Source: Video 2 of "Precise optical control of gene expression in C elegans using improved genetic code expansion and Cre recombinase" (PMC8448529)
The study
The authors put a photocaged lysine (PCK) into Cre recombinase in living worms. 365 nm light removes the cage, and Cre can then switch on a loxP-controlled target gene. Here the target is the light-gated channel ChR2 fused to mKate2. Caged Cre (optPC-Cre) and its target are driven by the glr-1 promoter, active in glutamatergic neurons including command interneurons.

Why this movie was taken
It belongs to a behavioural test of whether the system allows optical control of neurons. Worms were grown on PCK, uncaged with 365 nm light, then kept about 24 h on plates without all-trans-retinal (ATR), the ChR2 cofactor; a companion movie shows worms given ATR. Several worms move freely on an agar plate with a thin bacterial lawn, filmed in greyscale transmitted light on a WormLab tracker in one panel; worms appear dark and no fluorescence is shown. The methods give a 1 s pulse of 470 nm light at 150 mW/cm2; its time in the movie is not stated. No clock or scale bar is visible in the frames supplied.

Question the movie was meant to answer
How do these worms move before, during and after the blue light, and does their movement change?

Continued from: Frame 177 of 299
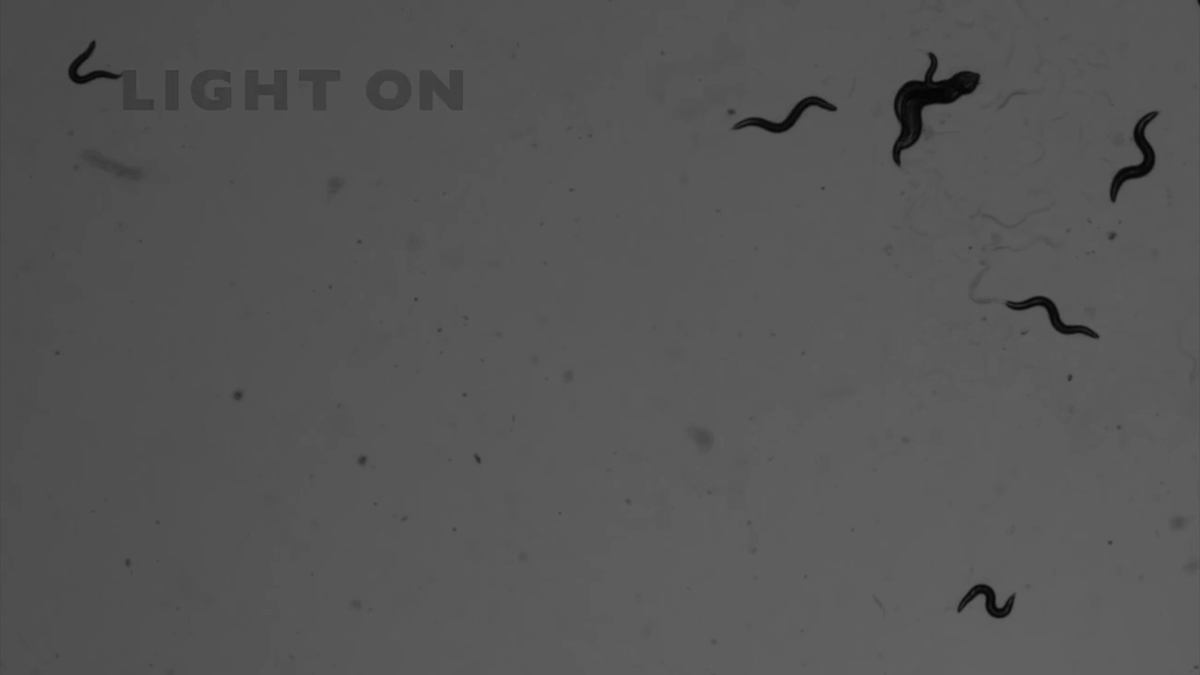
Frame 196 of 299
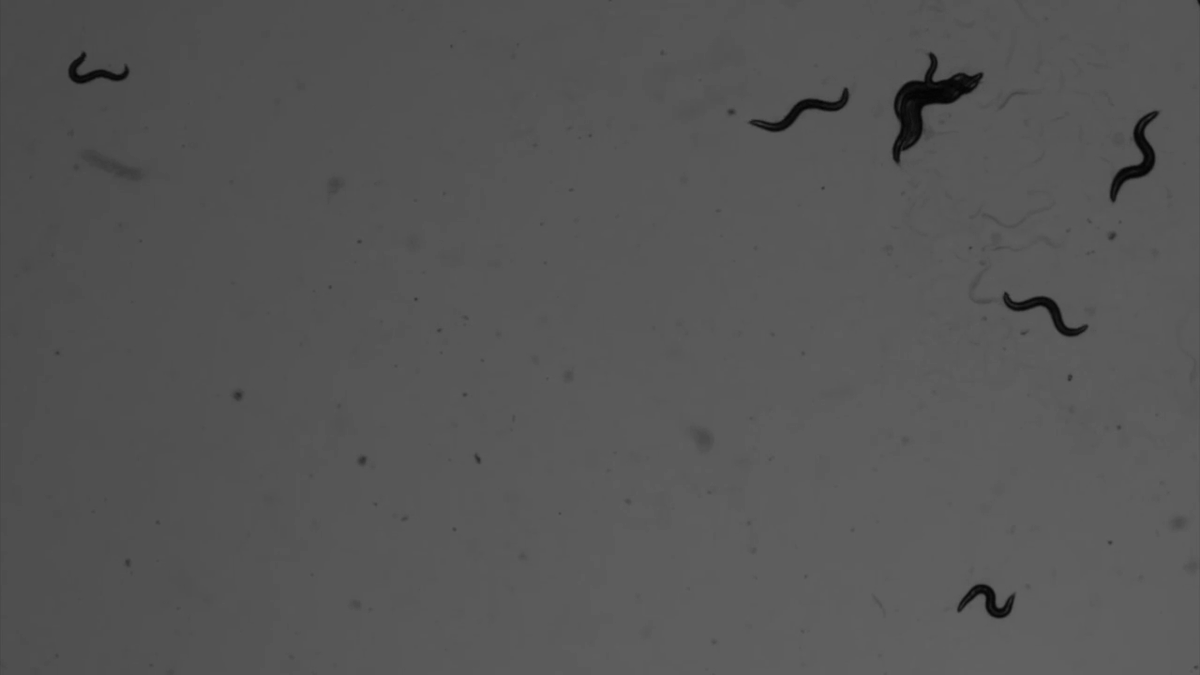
The motor circuits now clearly diverge as the captioned light ends: one worm runs forward and two back up. The worm nearest the clump keeps its forward programme, drawing its tail along as its leading end swings upward into a new bend.

The left-edge worm continues reversing by about 15% of a body length. Its fine tail slides outward and curls upward while its head is drawn down toward the old turn. The worm below the clump crawls no further: from about frame 182 its former leading end draws back gradually and curls as its former trailing end extends upward, and its midbody moves back by about a tenth of a body length. In both, AVA and A-type motor neurons have probably overtaken AVB drive.

The timing would suit a delayed LITE-1 response. Against this, the left-edge worm also reversed before the light, the two starts are about ten frames apart, and the near worm is unaffected. Spontaneous reversals therefore remain possible. Little or no ChR2 current without retinal still fits, because worms in the companion ATR movie change much earlier in the caption. The right-edge and lowest worms hold their postures.

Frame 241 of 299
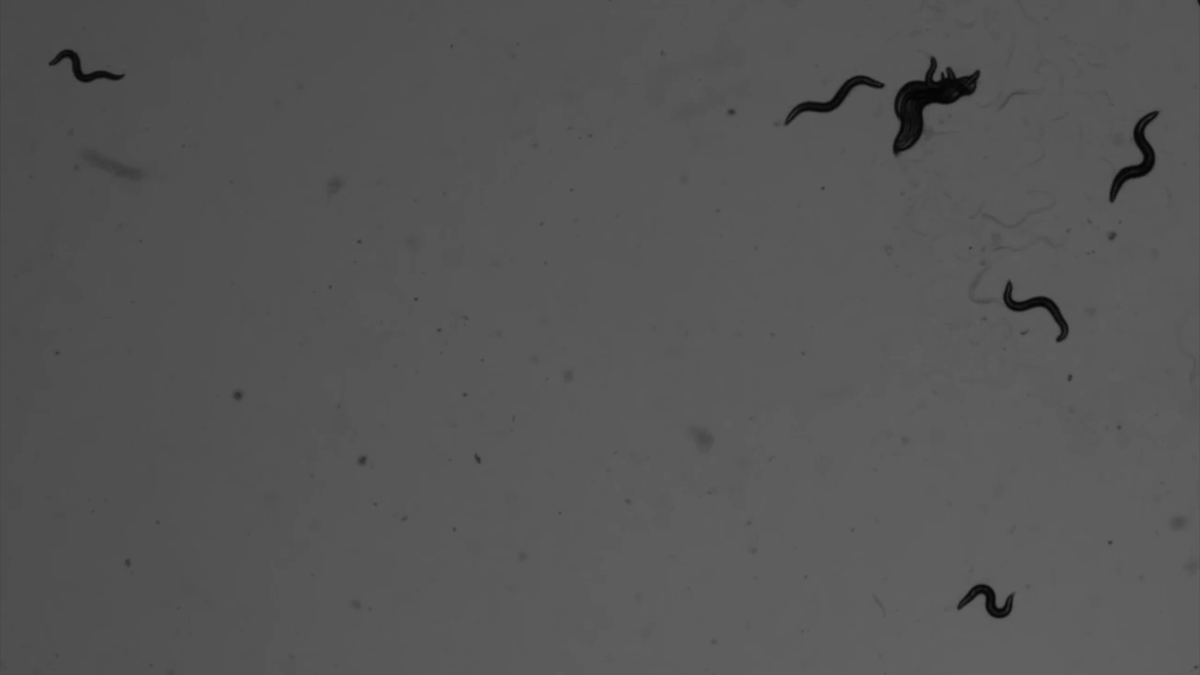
The motor circuits return to forward drive one worm at a time, and both reversals end. In the left-edge worm, backing up stops by about frame 205. The head then swings to the opposite side and leads the body forward by about 15% of its length, unfolding the deep turn into a new direction. This reverse-then-turn sequence is how worms commonly reorient.

In the worm below the clump, the reversal runs through the first half of this interval, for about another 13% of a body length, then stops by about frame 225. Meanwhile the former leading end swings through straight into a hook on the opposite side. AVA drive to A-type motor neurons has probably ended, leaving head motor neurons to make a deep bend that could redirect the animal, but it has barely begun to crawl on.

The worm nearest the clump advances about a third of a body length and starts its next bend, so AVB-led drive has persisted in it throughout. Small tips emerge from the clump, while the right-edge and lowest worms barely move.

Two reversals of different timing and length look more like independent decisions than one command, though weak light avoidance remains possible. The absence of an early shared change still fits ChR2 without retinal.

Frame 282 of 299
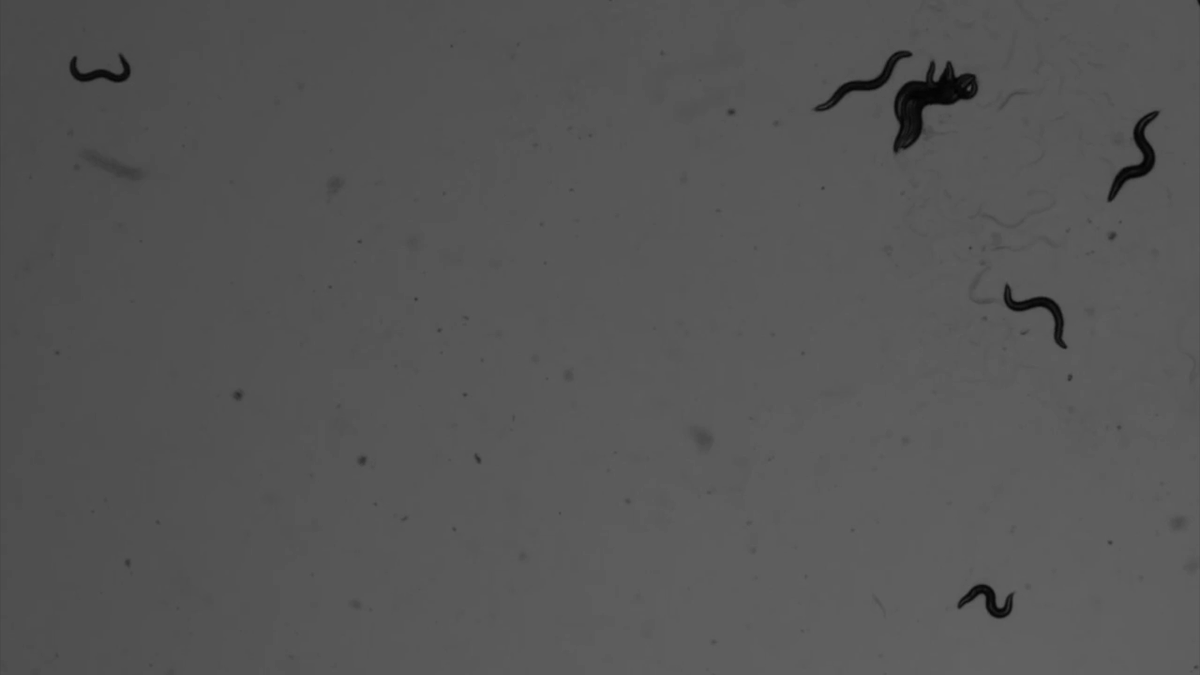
The motor circuits settle into different states well after the captioned light. The worm nearest the clump still runs the forward programme, advancing about a third of a body length, its leading end swinging into a bend that carries it up alongside the clump rather than into it. Head motor neurons probably start each bend, with AVB and B-type drive passing it backward.

The left-edge worm reverses again. From about frame 245 its tail slides outward and rises along the path it had just left, while its head is drawn back and curls the other way, about a quarter of a body length in all. AVA-led reversal has thus probably returned long after any pulse, as it also appeared before one, so this worm switches direction readily without light.

In the worm below the clump, the deep head hook gradually opens and the head extends again, but the rest of the body advances only a few hundredths of its length. One clump animal curls its protruding end into a loop, while the right-edge and lowest worms stay almost still.

With no early or shared response, weak or absent ChR2 drive without retinal fits best. Any LITE-1 effect cannot be told from spontaneous reversals in these few worms.

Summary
C. elegans crawls by passing alternating body bends from head to tail. From other work, AVB and PVC favour forward movement, while AVA, AVD and AVE favour reversal. The glr-1 promoter reaches both groups, and driving ChR2 from it usually causes a reversal right after light (PMC3080377). Without added retinal it should carry little current.

From frames 1 to 153, the worm nearest the clump and the one below it crawled steadily, probably forward. The left-edge worm ran forward around a deep turn, then reversed by about a quarter of a body length from about frame 95 to 147, before any light. The right-edge and lowest worms moved little. Across the "LIGHT ON" caption (about frames 153–180), the worm nearest the clump continued without a break. The left-edge worm began to reverse again at about frame 170 and the worm below the clump at about frame 182; these ended by about frames 205 and 225, each followed by a head bend to the other side. The left-edge worm reversed once more from about frame 245. Forward drive therefore was not interrupted together in these animals, as expected if the glr-1 neurons were not strongly depolarised.

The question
Before the light, two worms crawled steadily, one ran forward and then reversed, and two barely moved. In the first ten or so frames of the caption, none of the five changed direction or was jolted into motion. Later, two worms reversed at different times, one kept crawling forward and the other two stayed almost still.

The companion ATR movie gives the contrast. Within about ten frames of the same caption, all six of its worms stop, turn back or shift along their paths, including ones that had been still. The movie here therefore shows no fast, shared light response where one is seen with ATR. This fits missing retinal as the reason, but does not prove it from a few worms: ChR2 expression and light delivery are not visible, and only the caption marks the pulse. Weak, slower LITE-1 avoidance remains possible.

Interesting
1. Two worms began reversing about 17 and 30 frames after the caption appeared. This could be delayed LITE-1 avoidance or coincidence, since one of them also reversed before the light and again long after it. I am sure of the movements, but not that light caused them. Comparing many lit and unlit worms, with and without lite-1, would test this.

2. Some worms crawled while others stayed nearly still throughout, and one kept switching direction. This could reflect roaming and dwelling on food, or differences in health, age or PCK exposure. The difference is clear; its cause is not. Longer tracking on and off food, with and without PCK and uncaging, would separate these.

3. Several animals stayed in contact from frame 1 to 282 while their ends moved. They could be aggregating, as npr-1 loss promotes in other work, or simply not yet dispersed after transfer. I am sure of the persistence, but unsure of the cause. Spacing worms at the start, checking npr-1 genotype and varying oxygen would test it.

